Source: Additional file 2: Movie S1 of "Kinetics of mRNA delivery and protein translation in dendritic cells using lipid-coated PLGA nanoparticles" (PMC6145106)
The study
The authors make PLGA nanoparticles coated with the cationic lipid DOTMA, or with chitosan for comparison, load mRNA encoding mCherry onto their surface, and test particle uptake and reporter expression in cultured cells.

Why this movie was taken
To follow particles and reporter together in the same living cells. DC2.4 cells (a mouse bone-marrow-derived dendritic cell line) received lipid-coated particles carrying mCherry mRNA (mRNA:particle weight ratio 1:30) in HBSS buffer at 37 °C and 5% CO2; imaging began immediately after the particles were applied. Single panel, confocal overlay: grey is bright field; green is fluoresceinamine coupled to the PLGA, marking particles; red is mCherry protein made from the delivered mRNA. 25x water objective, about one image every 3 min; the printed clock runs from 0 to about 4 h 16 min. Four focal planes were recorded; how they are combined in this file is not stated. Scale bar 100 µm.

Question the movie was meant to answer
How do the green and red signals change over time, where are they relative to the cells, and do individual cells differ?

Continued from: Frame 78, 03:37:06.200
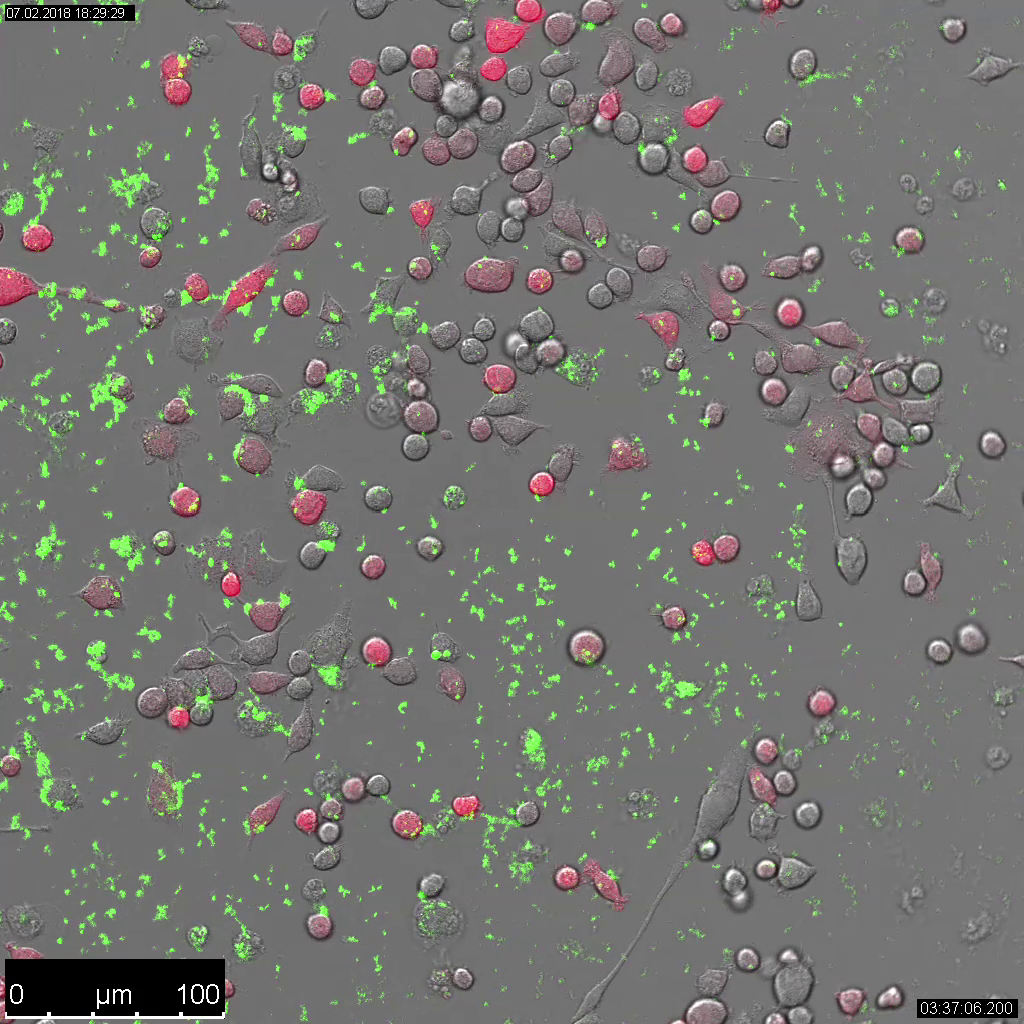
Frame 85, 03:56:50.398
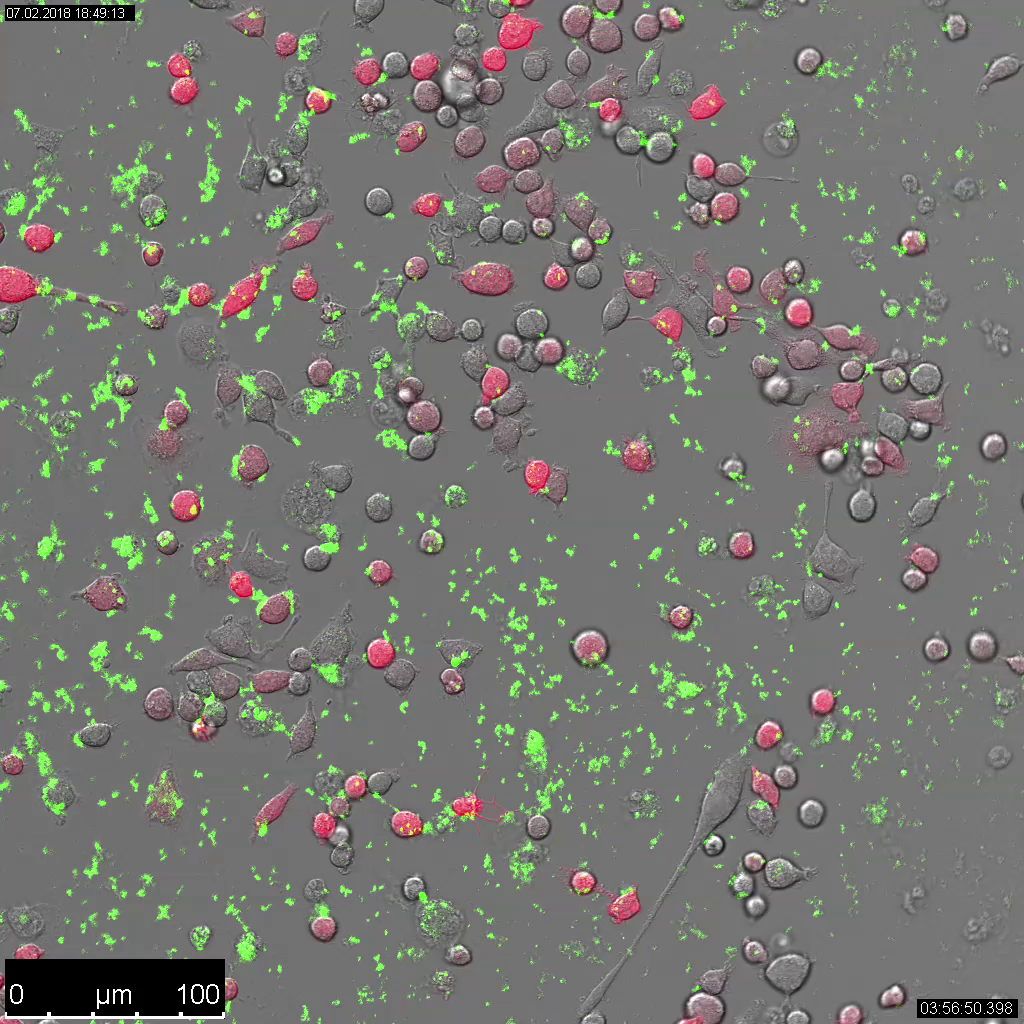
DC2.4 cells are still gaining mCherry, with no shared plateau. In the central group, a rounded, weakly positive cell moves, spreads into an angular shape and becomes brighter. Spreading thins the cytoplasm, so this gain probably reflects newly matured protein rather than thickness. A broad oval cell nearby also brightens with little change in shape, its particle puncta still distinct within the diffuse reporter.

The soluble reporter also reveals fine protrusions: two positive cells toward the lower middle show thin mCherry-filled threads, which probably include retraction fibres because one thread spans the gap left as the partners draw apart.

Losses continue alongside these gains. The angular, particle-bearing cell left of the central group, strongly positive after hours of brightening, is still filled with mCherry but broader and paler at 3 h 48 min. By 3 h 51 min it is a granular, mCherry-free remnant in which a nuclear outline shows, consistent with swelling and then membrane rupture. At the upper right, a cell without clear mCherry also becomes a translucent ghost, so reporter production is not required for death. The large-aggregate bearer near the lower-left cluster remains essentially dark.

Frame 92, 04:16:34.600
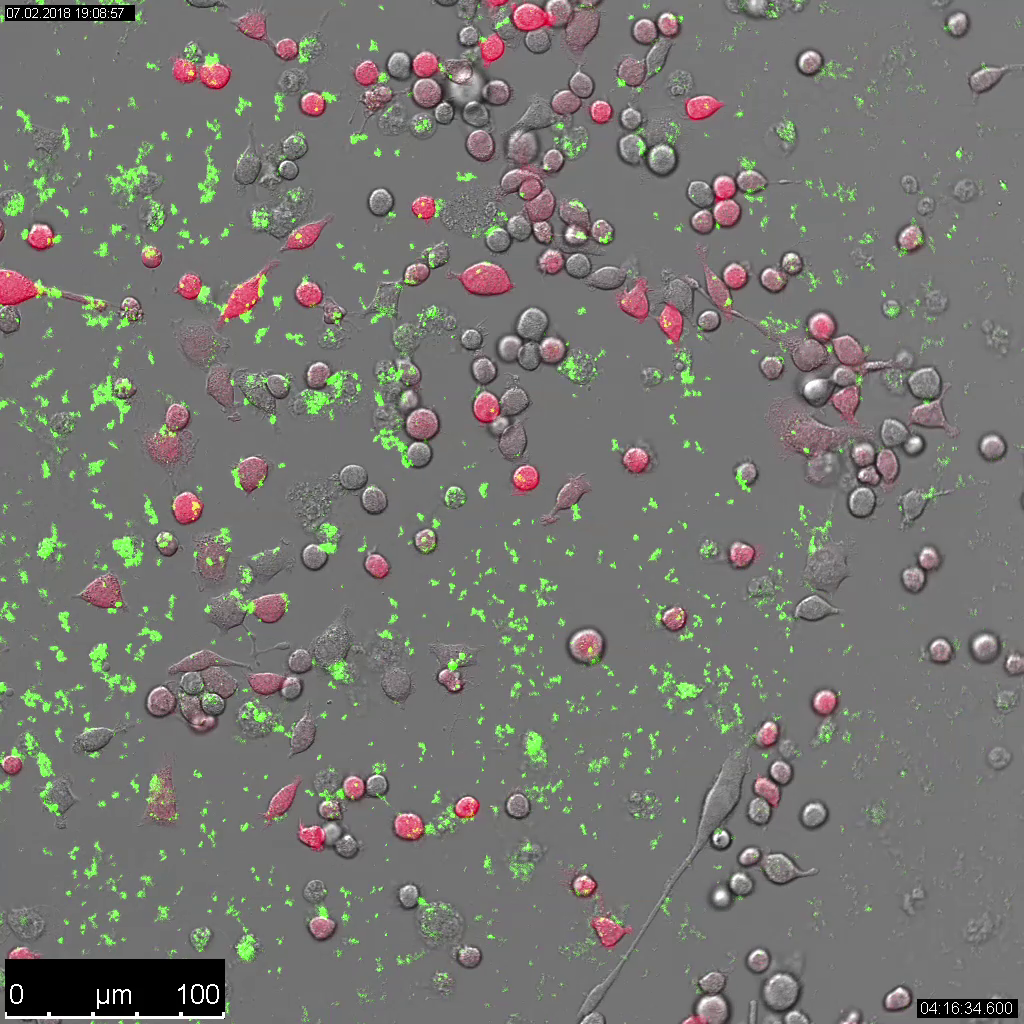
Most surviving DC2.4 cells keep or still gain mCherry as the recording ends, but the field-wide rise now appears slower than in the preceding hour. The thinly spread, formerly grey cell below the bright spindle cells at left has a faint diffuse signal, as does a flattened, particle-bearing cell above the lower-left cluster, and the broad oval cell still brightens without rounding. Translation or delayed maturation is probably still adding reporter in these cells, whereas several brighter round cells have nearly levelled off, so production there may roughly balance loss. The population peak is not clearly reached.

Expressing cells also stay motile: near the centre, a weakly positive cell leaves its bright neighbour and becomes spindle-shaped.

Losses add to the slowdown. Right of the lower-left cluster, a bright round cell turns granular at 4 h 5 min, is pale and blistered at 4 h 8 min and is a mCherry-free ghost at 4 h 11 min. Above the cluster, a bright compact cell lasts until 4 h 8 min and leaves a small, particle-coated remnant 3 min later. Both fit lysis. A spread, mCherry-negative cell in the upper centre becomes a granular, particle-coated remnant, again showing that death does not require visible expression.

The large-aggregate bearer remains essentially dark, so four hours of particle contact gives very unequal output, probably limited by uptake, endosomal escape or translational fitness.

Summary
DC2.4 cells bind cationic mRNA-bearing particles. Some mRNA presumably escapes endosomes into the cytosol, ribosomes translate it, and mCherry matures and glows. At 0 min the cells lack convincing signal from either label. Isolated particle specks first appear by 8 min and are widespread on cells and bare substrate by 34 min; clumps and the total labelled area then keep growing for most of the recording. A first faint mCherry-positive cell appears by about 50 min, some 35 min after a particle clump is seen on it. Roughly ten are positive by 1 h 08 min, about thirty by 1 h 41 min, fifty or more by 2 h 15 min and about a hundred by 3 h 12 min. Many cells keep brightening to 4 h 16 min, although the field-wide gain slows near the end as some cells level off and others die. Expressing cells spread, round up and move. Some fade suddenly: two had only left focus and returned by 3 h 34 min, whereas at least six others became mCherry-free ghosts or granular remnants, most within about 3 min, probably through membrane rupture. Many cells remain dark.

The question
The movie answers it partly. Particle signal comes first (33 min frame), mCherry follows (1 h 08 min) and keeps rising (2 h 49 min, 3 h 37 min, 4 h 16 min) without a shared plateau. Particles form puncta or clumps on cells and bare substrate, while mCherry fills cell bodies and fine processes. Individual cells clearly differ in onset and brightness, and among mCherry-positive cells visible particle load shows essentially no correlation with brightness. Internalisation, endosomal escape and translation cannot be separated, since the combination of focal planes is unknown and no membrane or endosome marker is present. Peak expression and true rates also remain unresolved: the recording ends early, and rounding and focus alter brightness.

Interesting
First, the large-aggregate bearer near the lower-left cluster stays essentially dark, while some sparsely speckled cells glow. Large clumps may resist uptake or escape poorly; with other lipid nanoparticles only a small fraction of RNA leaves even galectin-marked, damaged endosomes (PMC12217163). Fluorescein also dims in acid, so internalised particles may be undercounted. The mismatch is clear, its cause uncertain. Single-cell tracking with a pH-insensitive particle dye, labelled mRNA and a galectin escape reporter would test it.

Second, granular remnants carry many particles, and both mCherry-positive and mCherry-negative cells die. Particles could kill cells, or simply stick to exposed membranes and debris. With related DOTMA-PLGA particles, plain carriers showed no sign of toxicity to DC2.4 cells over 4 h, whereas mRNA-loaded, DOTMA-rich ones slightly damaged membranes after 24 h in unsupplemented medium (PMC9782540). I am confident of the association, not its direction. A live death dye with untreated, empty-particle and unilluminated controls would order events.

Third, the giant cell at lower right, with a very long process, narrows from a broad sheet yet stays without clear mCherry throughout. It may take up few particles or translate poorly. This is one cell, so confidence is low; uptake, ploidy and translation could be measured in similar cells.

